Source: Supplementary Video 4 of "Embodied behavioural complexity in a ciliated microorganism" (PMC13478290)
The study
The authors film free-swimming Pterosperma sp., a single-celled marine alga with a cell body of about 10 µm and four cilia about 67 µm long that can bundle and act as one. They trace the shape of the bundle in each frame and ask how its movements relate to what the whole cell does, which they class as Swim, Stop or Reorient.

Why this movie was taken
It pairs footage of a cell with a map of its ciliary beating. Right: unlabelled live cell, differential interference contrast, 40x objective, filmed at 1000 frames per second; clock in ms, scale bar 20 µm. Left: 3D plot with axes MDS 1, 2 and 3 (multidimensional scaling), computed from the shape and frequency content of the beat; nearby points mean similar beating. Grey points are all 219,368 waveforms from 125 cells. Red marks the filmed cell's current position, with a red line in the frame shown. A title card opens the movie. The number of clips, and whether the clock restarts between them, is not stated.

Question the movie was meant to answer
How does the position on the map change as the cell's ciliary beating and movement change?

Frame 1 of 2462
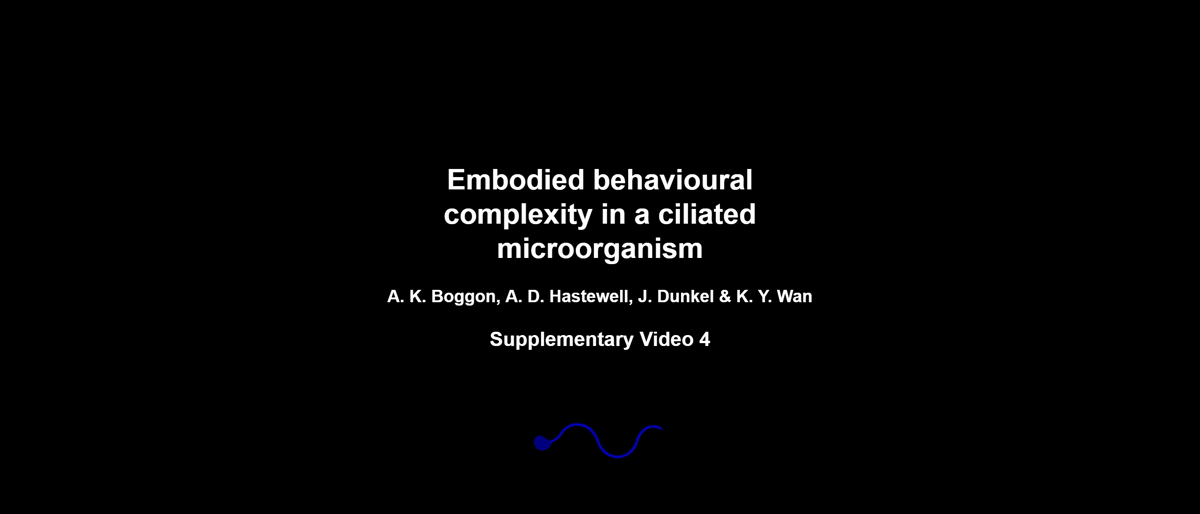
Pterosperma is a single-celled green alga that swims with four cilia, each about 67 µm long and so more than six times the length of its roughly 10 µm body. In motile cilia generally, dynein motors slide the microtubule doublets of the axoneme past one another, and restraints within the axoneme turn that sliding into bends that travel along the shaft. At this scale viscosity dominates and the cell cannot coast, so thrust lasts only while the bends keep moving, and any change in waveform or frequency should alter its motion almost at once. Here the four cilia can bundle and act as one, probably held in step by hydrodynamic and close-range contact, so a single traced curve can stand for the whole propulsive apparatus.

With no nervous system, the cell must switch between Swim, Stop and Reorient through its own signalling; in other green algae, calcium entry changes the ciliary beat, but this movie carries no calcium reporter. The experiment asks whether those switches appear as moves between regions of a map of beat shape and frequency.

The cell's present state is still unknown: this title card offers only a drawing of a small body with one undulating bundle, a schematic rather than evidence of beating.

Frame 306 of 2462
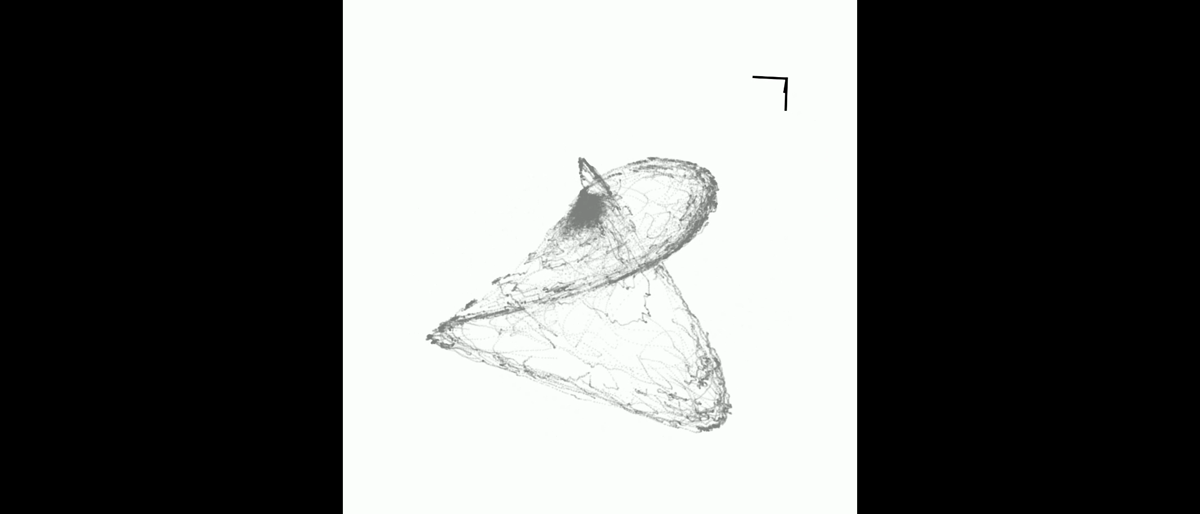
Pterosperma's ciliary bundle uses a limited, structured repertoire: the pooled beats of 125 cells lie on a thin, folded sheet with crowded rims and one dense knot, leaving most of the plotted space empty. Dynein-driven bending, axonemal elasticity and viscous drag probably allow only certain combinations of shape and frequency, although multidimensional scaling can itself bend a simple continuum into an arc. The rims and knot are presumably beat patterns that cells hold or return to often, and the fine threads across the sparse interior look like single cells passing between them. Continuous threads are expected, because a bundle can deform only slightly in the millisecond between waveforms.

All the points together amount to about 220 s of beating, under 2 s per cell on average, so slower behaviours may be missed. The map turns only because the viewpoint rotates. No live cell or current position appears yet, so Swim, Stop and Reorient cannot be assigned to regions.

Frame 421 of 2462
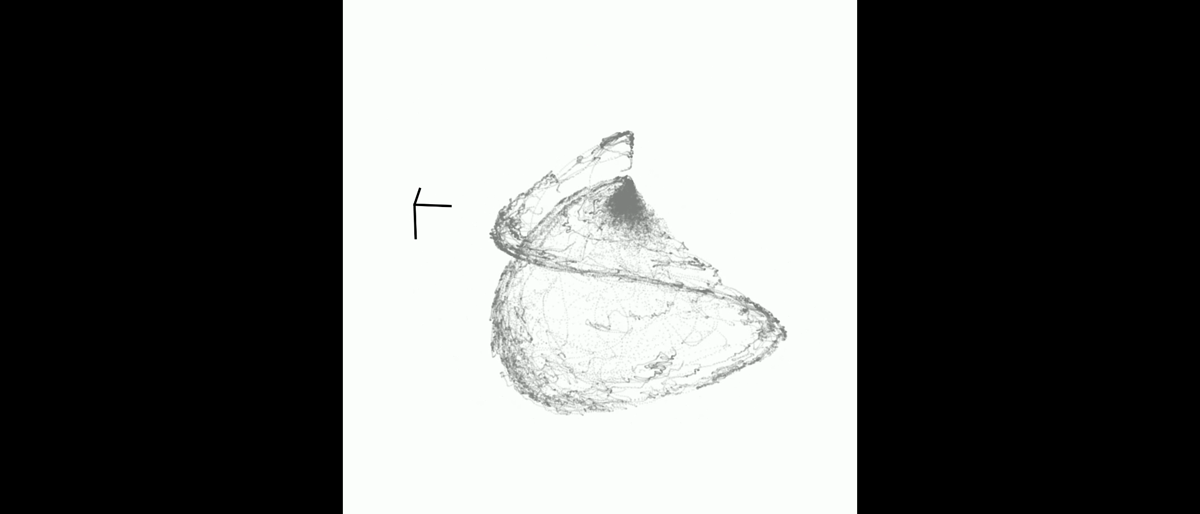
No cell changes its beating in this interval: the same pooled waveforms are seen from new angles, and there is still no live cell or current position. The turn does strengthen the idea of a constrained ciliary repertoire. The waveforms stay on a curved sheet that narrows to a thin edge in some views, and the knot stays compact throughout, so its crowding reflects many similar beats rather than chance overlap along one line of sight.

The spacing within single tracks adds something about timing. If neighbouring dots are consecutive 1 ms samples, the widely spaced dots crossing the interior mark bundles changing their beat quickly, while the tight squiggles along the rim mark beats that drift slowly. Cells probably linger in rim and knot patterns and pass rapidly between them. Whether the knot represents swimming, stopping or something else cannot yet be told.

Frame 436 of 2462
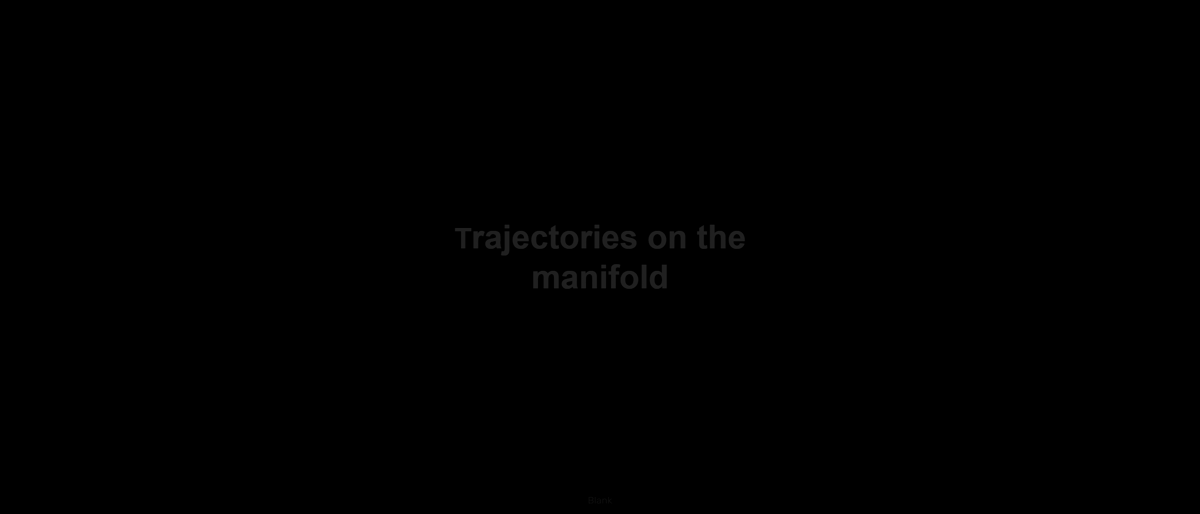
No cell acts in this interval: the pooled map gives way to a title card, "Trajectories on the manifold", so nothing new is learned about ciliary beating or cell movement. The word "manifold" shows that the authors, too, treat the bundle's beats as lying on a constrained surface, but that is their interpretation rather than fresh evidence.

The title suggests that single cells will now be followed through this repertoire, which the pooled points could not show. If the knot and rims are beats that a cell sustains, its position should linger there while its movement stays steady, and a switch between Swim, Stop and Reorient should carry it quickly across the sparse interior. If position instead wanders without any change in movement, different beats may serve the same behaviour.

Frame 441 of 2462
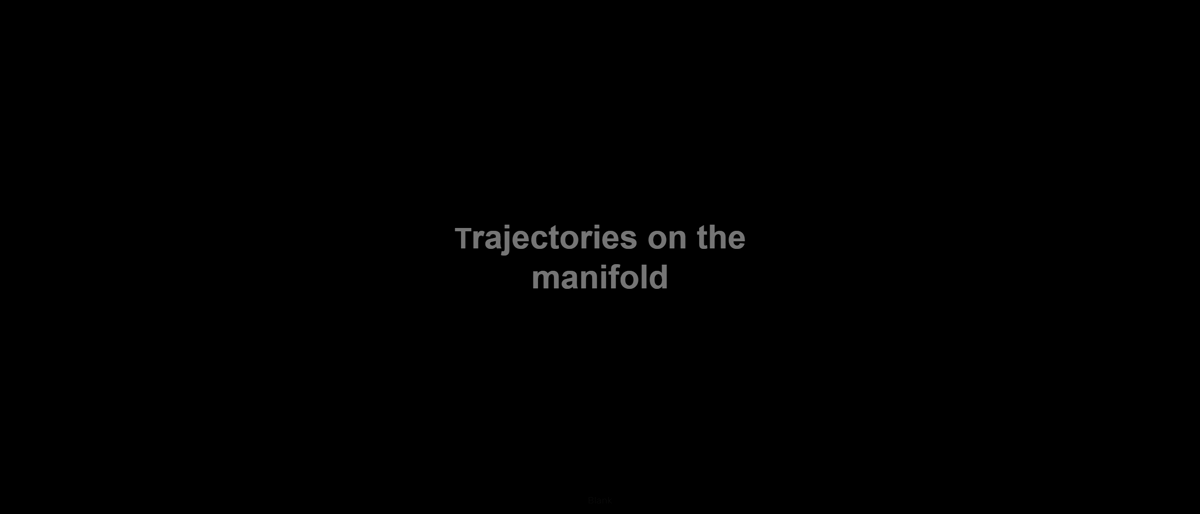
No cell or ciliary bundle is in view during this interval: the title card announcing single-cell trajectories is only fading in, so the frames say nothing new about beating, thrust or behaviour. Pterosperma's state therefore remains unknown, and the links proposed earlier between the knot, the rims and Swim, Stop or Reorient are still untested predictions.

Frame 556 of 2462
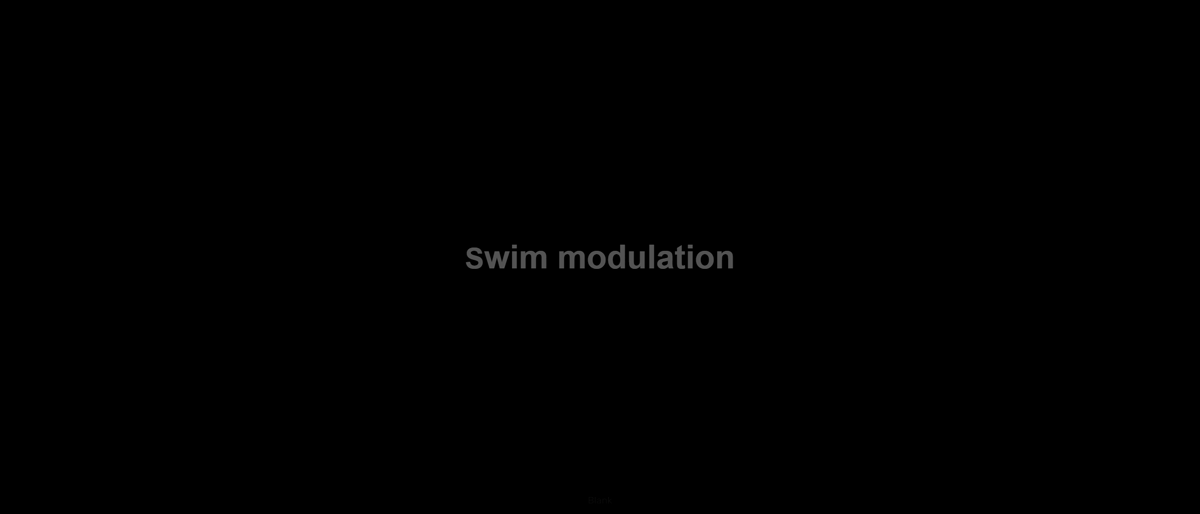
No cell is beating in view yet: a second title, "Swim modulation", appears and is now fading out, so ciliary action remains unseen. The wording does narrow what to expect, because it implies that a cell can vary its beat while it keeps swimming, rather than only switching among Swim, Stop and Reorient. Swimming would then occupy a stretch of the map instead of a single point.

In other green algae, small changes in calcium, second messengers or dynein regulation tune beat frequency and bend amplitude without halting the cilia, and Pterosperma probably has similar control, though nothing here can report it. If so, the coming cell's position should drift continuously along one part of the sheet while its bundle keeps propagating bends and its body keeps moving. A jump across the sparse interior, or a pause in movement, would instead point to a change of behaviour.

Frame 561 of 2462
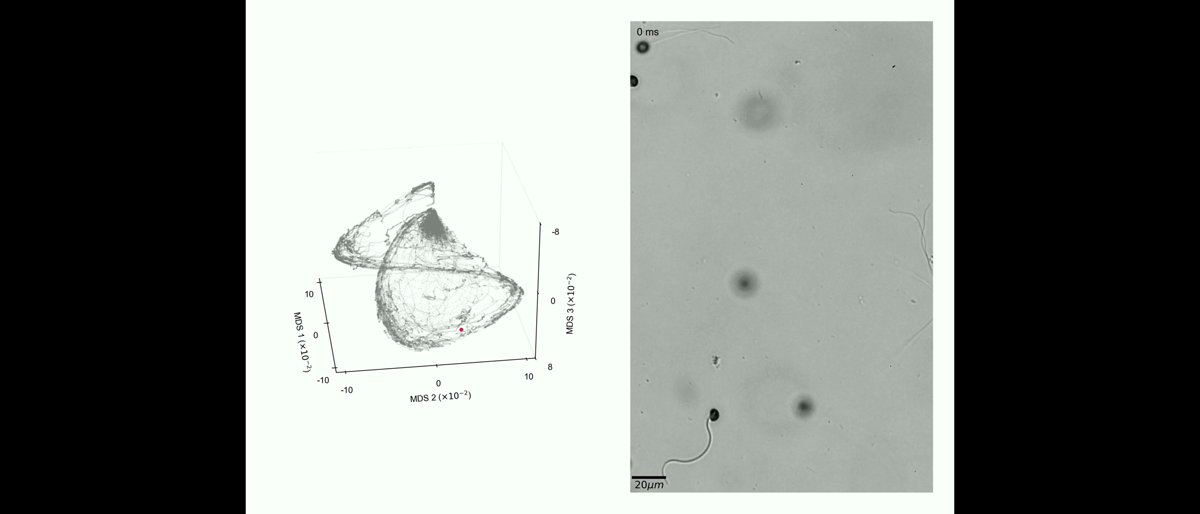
Pterosperma is seen alive for the first time, and the in-focus cell at the lower left, presumably the tracked one, holds its cilia together as a single bundle. One thick line leaves the body in a smooth S, with two opposite bends along roughly 50 to 60 µm, close to the expected ciliary length. Opposing bends are what travelling waves of dynein-driven sliding would produce, and the "Swim modulation" title implies swimming, but at 0 ms neither propagation nor thrust can be seen.

Bundling is not the only arrangement: at the opposite side of the field, and near the top, finer filaments lie apart, probably the separated cilia of other cells.

The tracked beat plots away from the dense knot, in the sparser part of the sheet near its lower rim, although depth is ambiguous in this view. If this cell is indeed swimming, Swim is not confined to the knot. That fits a range of swimming beats, but one point cannot show modulation.

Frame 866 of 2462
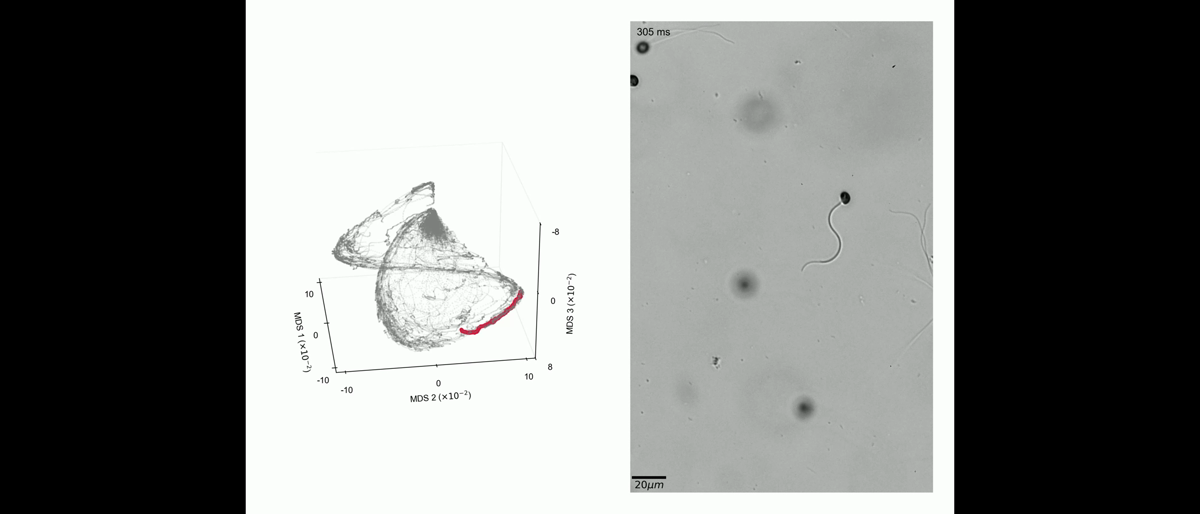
The cell swims continuously while gradually altering its beat, the pattern predicted for swim modulation. It travels about 150 µm in 305 ms, roughly 0.5 mm/s, body leading and the single bundle trailing, while neighbouring cells stay put, so this is self-propulsion rather than flow. Bends run from base to tip along the bundle, about 70 times a second at first, which pushes the cell body-first.

Its heading curves gently and speed falls by about a fifth, in step with beat frequency, which drops to about 60 Hz. The bends keep their size, swinging some 10 to 11 µm to each side, and their wavelength shortens only slightly, from about 62 to 56 µm. Fewer beats per second, not weaker ones, therefore explain the slowing. In isolated Chlamydomonas cilia, too, ATP level changes frequency with little effect on amplitude (PMC12242449); what sets the pace here is not reported.

Meanwhile its map position drifts along the rim to the far MDS 2 end, without crossing the interior. The rim is therefore a path through swimming beats, not just a set of held patterns as I suggested.

Cells with separated cilia at the field's edges barely change, consistent with rest, though they may be stuck.

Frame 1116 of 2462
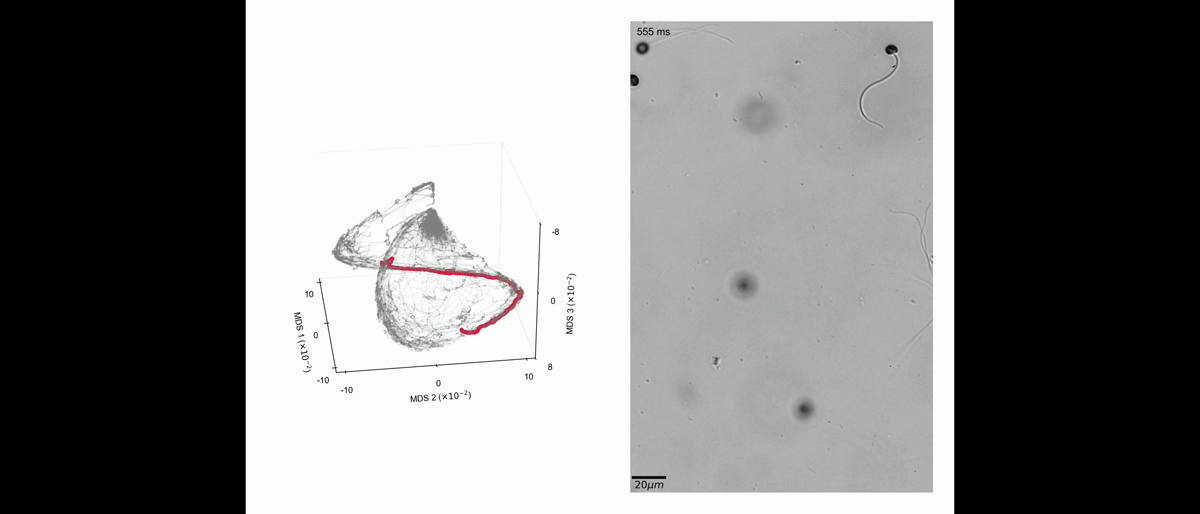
The cell keeps swimming but shifts to a slower beat with broader bends. Over 250 ms it covers about 90 µm on a nearly straight course, body still leading and cilia still in one bundle, and its speed falls from roughly 0.43 to 0.33 mm/s. Beat frequency falls in proportion, from about 60 to 46 Hz, while the wavelength lengthens from about 56 to 66 µm, so fewer bends fit along the bundle at once. Bend amplitude hardly changes, and each beat still carries the cell about 7 µm; the loss of speed is therefore a loss of pace rather than of stroke size.

The beat lingers at the far MDS 2 end until about 345 ms, then runs along the other crowded edge to negative MDS 2, ending in a small hook by 555 ms. One swim therefore spans much of the map without a Stop or obvious Reorient.

A longer wavelength at lower frequency suggests that dyneins take longer to switch from one side of the axoneme to the other, giving each bend more time to spread, but the cause of that retiming is not visible. Swimming slightly out of plane could alter apparent shape, although the bundle stays sharp.

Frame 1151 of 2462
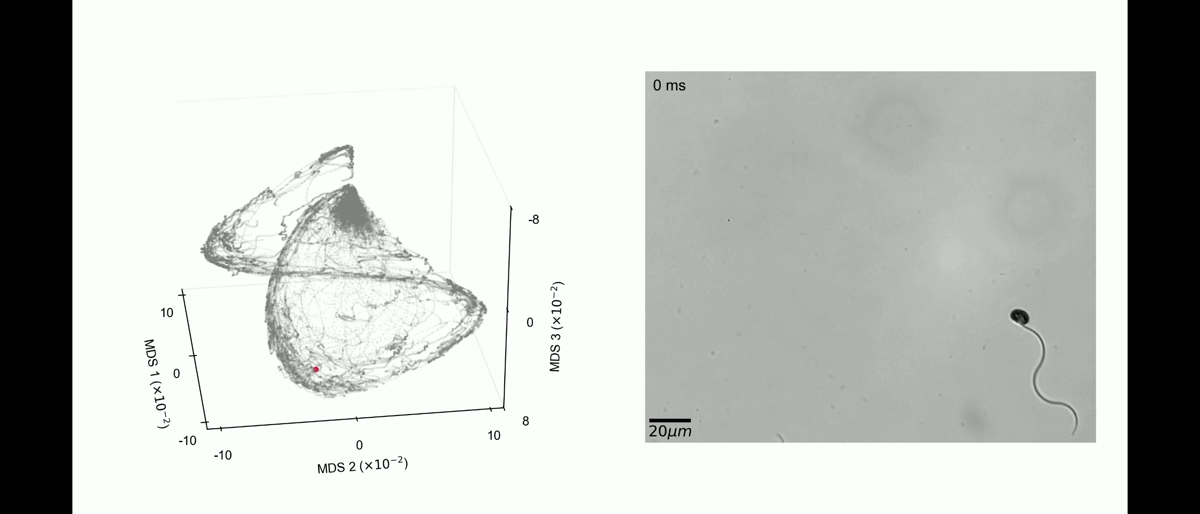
The cell in this new recording also starts with its cilia joined in one bundle. The clock is back at 0 ms in a different field, so this is a fresh clip, perhaps of another cell, and not a continuation of the last swim. The bundle leaves the body as a smooth wave of about three alternating bends, roughly 70 µm along its contour, so nearly the whole cilia appear to lie in focus. Such bends fit travelling waves driven by dynein sliding, but a single view cannot distinguish active beating from a bundle at rest in a curved shape.

The beat sits just inside the lower rim at slightly negative MDS 2, farther along that rim than where the previous swim began and well away from the knot. If this cell swims the same way, its body should lead away from the trailing bundle. The map position alone does not yet establish Swim, because no movement can be judged.

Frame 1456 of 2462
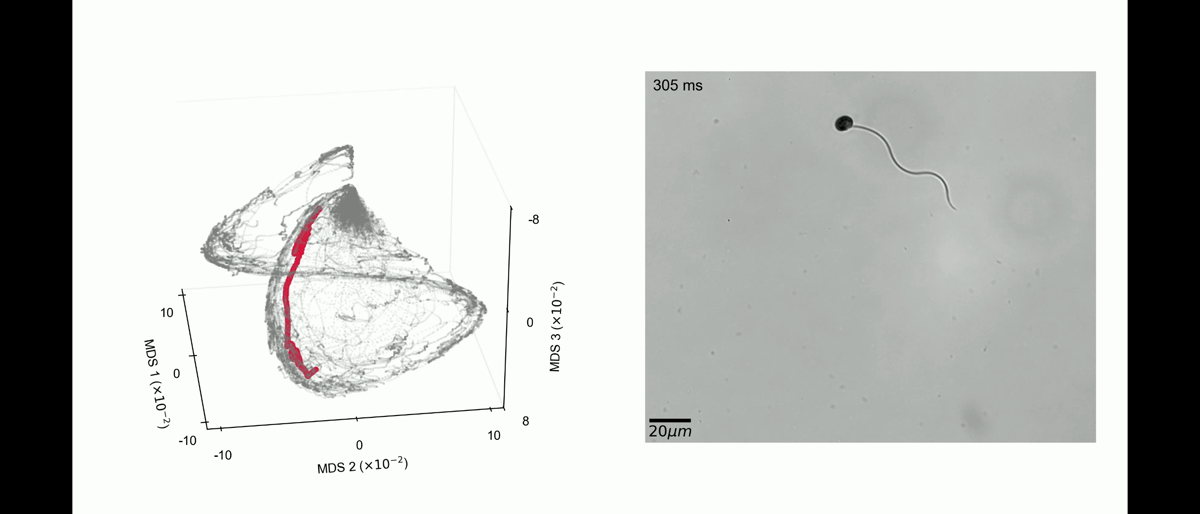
The cell keeps swimming while shifting to a flatter, quicker beat that propels it less, another case of modulation without a Stop. It travels about 125 µm in 305 ms, body leading and the single bundle trailing. For the first 150 ms base-to-tip waves pass at about 85 Hz and speed holds near 0.48 mm/s; it then falls to about 0.3 mm/s as the path bends gently by some 35°.

The beat does not slow with the cell: its frequency rises to slightly over 100 Hz. The bends shrink instead, from about 7 to 4 or 5 µm to each side in mid-bundle and most strongly near the body, while wavelength shortens only slightly. At this scale thrust falls steeply with amplitude, enough to outweigh the faster rhythm. Dyneins probably switch sides sooner, before a large bend can build, instead of simply working more slowly. Isolated Chlamydomonas cilia likewise do not combine high amplitude with high frequency, perhaps because of energetic limits (PMC12242449).

The map change matches this timing: the beat lingers along the lower rim until about 150 ms, runs quickly up the edge by about 220 ms, drops back a little and lingers, then reaches the knot's border. Fast shifts can therefore follow the rim, and beats bordering the knot can still propel the cell. The curved path may reflect a slight bias in the bending.

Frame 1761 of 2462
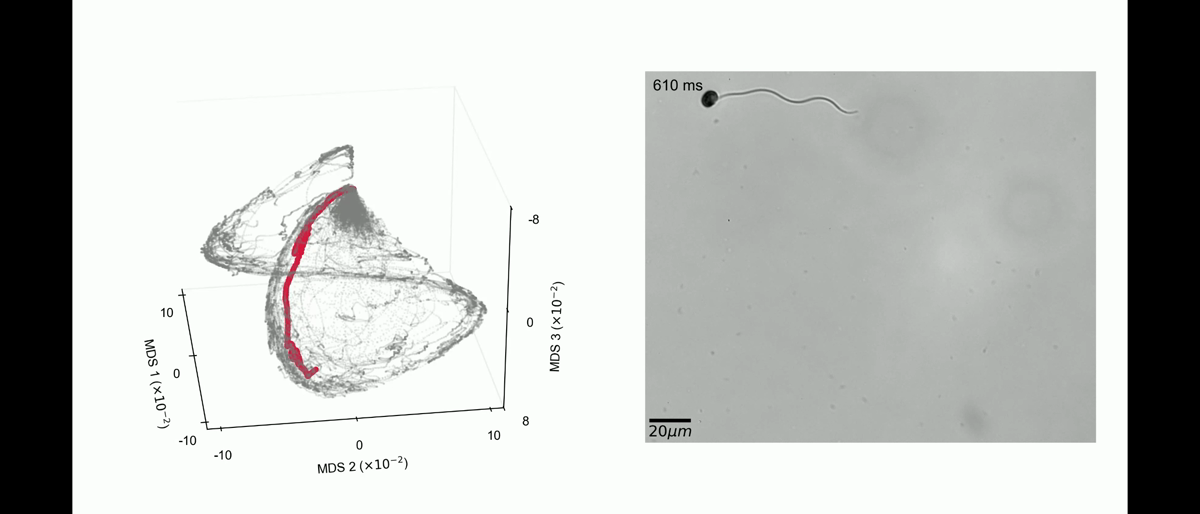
The cell keeps swimming with ever flatter bends, so its modulation continues without a Stop. Speed falls steadily from about 0.28 to 0.15 mm/s, and the gentle turn adds some 30° at an even rate. The bundle stays intact with three or four bends, which shrink from about 4 to 3 µm to each side. Its end-to-end span lengthens slightly, whereas tilting out of focus would shorten it, so the amplitude loss is probably real.

The rhythm keeps quickening as the bends shrink, from about 110 to 145 Hz, while wavelength shortens from about 37 to 32 µm; views 5 ms apart make these waves seem to run backward, because more than half a cycle passes between them. Each beat now moves the cell only about 1 µm, compared with nearly 6 µm when this swim began. The cilia are thus not running down: dyneins seem to be switching faster through smaller bends, with little thrust to show for it.

The beat drifts slowly along the upper rim and ends at the knot's apex, with no crossing of the interior. The knot's tip therefore includes low-amplitude, high-frequency beats that still propel the cell. If it also holds nearly straight, quiescent bundles, Swim may grade continuously into Stop there, but no such stop is seen here.

